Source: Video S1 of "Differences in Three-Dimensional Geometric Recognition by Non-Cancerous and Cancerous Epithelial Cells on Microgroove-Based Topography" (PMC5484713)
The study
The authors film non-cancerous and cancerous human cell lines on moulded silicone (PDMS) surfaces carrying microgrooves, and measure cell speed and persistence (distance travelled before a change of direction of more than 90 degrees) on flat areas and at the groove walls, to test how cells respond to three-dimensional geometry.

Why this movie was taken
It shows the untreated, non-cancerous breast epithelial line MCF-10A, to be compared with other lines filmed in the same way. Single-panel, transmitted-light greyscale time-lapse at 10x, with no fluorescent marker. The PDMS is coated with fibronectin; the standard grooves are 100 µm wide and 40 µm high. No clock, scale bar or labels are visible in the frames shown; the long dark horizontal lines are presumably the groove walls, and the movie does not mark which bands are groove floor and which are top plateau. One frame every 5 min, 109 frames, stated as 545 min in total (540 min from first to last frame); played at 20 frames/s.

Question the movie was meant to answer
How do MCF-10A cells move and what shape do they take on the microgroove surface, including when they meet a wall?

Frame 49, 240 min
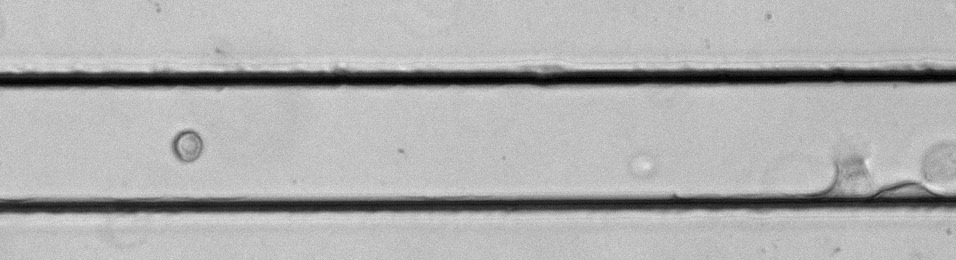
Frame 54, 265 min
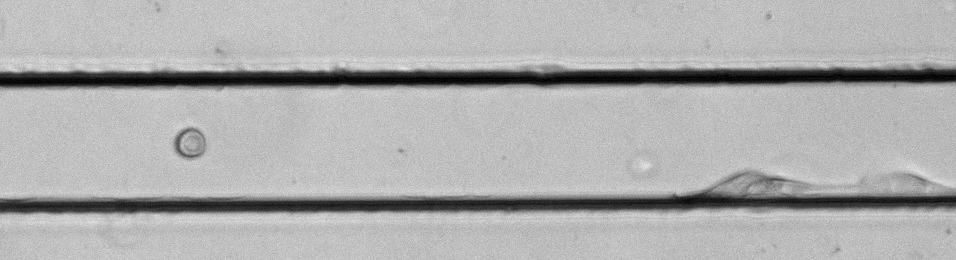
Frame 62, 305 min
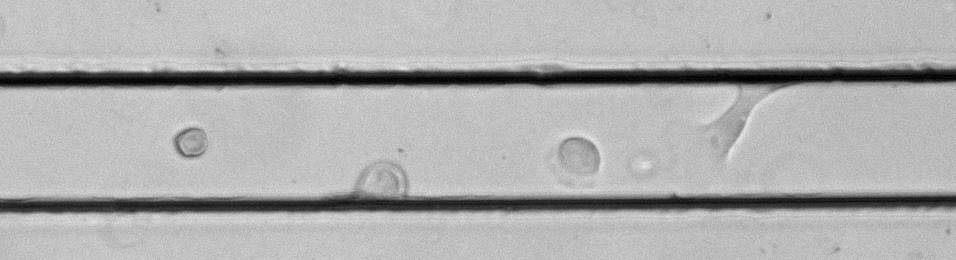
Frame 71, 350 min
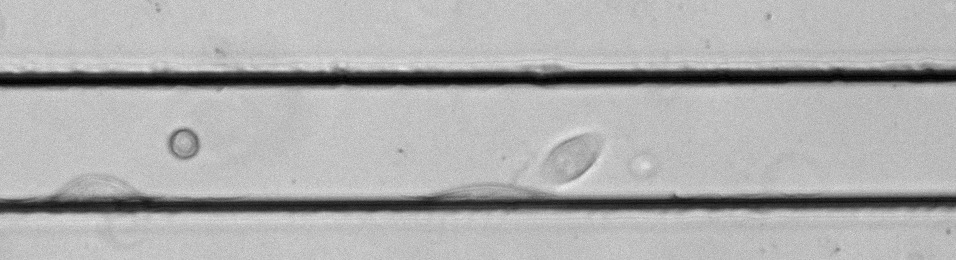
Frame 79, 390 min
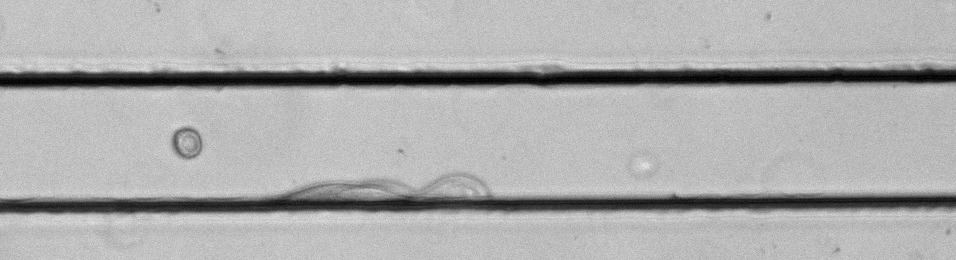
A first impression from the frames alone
The second daughter retraces its sister's route about half an hour later. Frames: the nearer daughter crosses the open surface, bends back and joins the wall by about 330-335 min. The farther daughter first grips the opposite wall, then leaves it, passes close to places its sister occupied roughly 30 min earlier, and joins the same stretch of wall by 365-370 min. Free cells on a uniform flat surface need not converge like this. Established: migrating cells can deposit matrix or membrane remnants that bias later movement. Inference: the second cell may follow a trail, or respond to its sister at a distance. With one pair, chance or inherited polarity remains possible.

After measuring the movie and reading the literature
Second daughter cell follows her sister's last steps
In one of one pair of breast epithelial sisters seen crossing open floor, the second daughter covered the last 100 µm or so of her sister's route back to the wall about 35 minutes later, soon after the two had apparently touched, so this pair cannot show that she followed a trail.

The test that would decide the cause cannot be run here: this movie holds one sister pair, and no other movie shows this untreated line. What follows is one event.

A breast epithelial cell divides at the groove wall, and its two daughters cross the open floor before returning to the same wall. They are sisters: one round cell becomes two, joined by a thin bridge until frame 58.

Seen: in 7 of 7 frames from 67 to 73 the second daughter lies on average 3.8 µm, and at most 6.3 µm, from her sister's path, over 98 µm. Her body is about 28 µm wide. Adding 4 px of error to her positions does not remove the match. The best lag is 35 min, and both slow at about the same place. Against the reader's wording, in 7 of 7 frames from 60 to 66 she is 15-52 µm off the path. She joins the route part-way.

Untested: what steers her. A plain candidate is contact. She spreads a thin sheet towards her sister, and in one frame, at 320 min, a faint line joins the tip of one to the rear of the other. It is darker than 17 patches of sheet texture, but only about a quarter as dark as the true bridge, and I placed it after looking. The shared route starts ten minutes later. At frame 69 the sister, spread along the wall, is 8 µm away, and by 70-71 they touch, so the last steps lead onto her. The paper finds this line 2.5 times faster at walls.

Some things speak against contact. The measured gap is 24 µm at the frame with the line and 51 µm two frames later, and the path is still followed closely through frames 67-69 with no contact visible. Chance alone is not likely but not excluded: random walks match as well in 0.6-6% of runs, depending on the frames used, for an event chosen by eye. No trail was seen, but bright field would miss thin matrix.

Of five other movies opened, one gave sisters I could follow; they stayed joined. The figures and supplement pages viewed show speeds, persistence, staining and drug-treated cells, not sister tracks. The nearest opened paper shows footprints that guide MDCK and Caco2 cells; only this single event is added.

Verdict: a real but partial retrace in one pair, most likely contact plus the wall. To test it, film many divisions, compare sisters with unrelated pairs, and stain the floor for laminin and fibronectin.

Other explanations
1) Chance on a narrow floor (about 22%). A random walk from frame 67 with the observed steps and turns matches as closely in 1.6-1.9% of runs, and in 5-6% of runs that reach the same stretch of wall. Other windows: frames 60-73 0.8% (2.1% with wall), 64-73 1.5% (4.7%), 66-73 0.6% (2.4%), 67-69 3.7%, 67-70 6.4% (0 of 574 with wall). For chance: the event was picked by eye, and the null uses only these two cells' own 27 turns and models no pull of the wall. Against: these fractions are small, and the pause matches.
2) Deposited matrix or membrane trail (about 15%). For: close match with no visible contact at 67-69; footprints are shown in MDCK and Caco2. Against: off the path in 7 of 7 frames before 67; floor already fibronectin-coated; no residue seen, though thin matrix would be invisible.
3) Inherited polarity or shared programme (about 5%). For: 35 min lag, speed r = 0.76. Against: the routes differ before frame 67.
4) Fixed surface feature (about 3%). Faint rings and a crescent near x 610-645 were there before the cells came; not linked to the turns, not excluded.
5) Drift or tracking error: excluded.

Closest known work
PMC8257581 (opened, passages read), the nearest: MDCK and Caco2 cells deposit fibronectin and laminin footprints; cells tend to return to visited ground, and ground used by earlier cells changes later cells' motion, in 1D and 2D. Same: motion over ground another cell has used. Differs: cell line, many cells with controls, division blocked in part, isolated cells. Left as new here: only one described event, a breast epithelial sister joining her sister's route part-way after a likely touch; no new mechanism.
PMC7145876 (opened, passages read): MCF10A in grooves with other wall angles; the passages concern focal adhesions.
PMC3422298 (opened, passages read): short-lived cell contacts and aggregation; no sister retrace in those passages.
PMC10431708 (not opened, abstract): fibroblast membrane tracks steer cancer cells.
PMC5702049 (not opened, abstract): intestinal sisters mostly stay neighbours; tissue, not a surface.

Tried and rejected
Null from automatic tracks in S5: 990 overlapping segments from 23 tracks, none under 6 px mean. Rejected: few tracks, another line, no positive control. RWPE2 turn pool (7 turns): too small; it gave 4.4%, and 3.8% for runs reaching the wall. Searched-line null in supposedly cell-free frames (mean -2.2, SD 4.1, minimum -28): rejected as a null because wall cells evidently entered the search window, so the fixed-line null and the sheet patches are used instead; the sheet patches were searched over a narrower range than frame 65, and the line was placed after looking. The bridge in frames 57-58 is the positive control for seeing a thread. Residue subtraction has no positive control for matrix. First masks merged cells and were replaced. Refined centres for the first daughter at frames 56-57, and all centres after contact, are less certain.

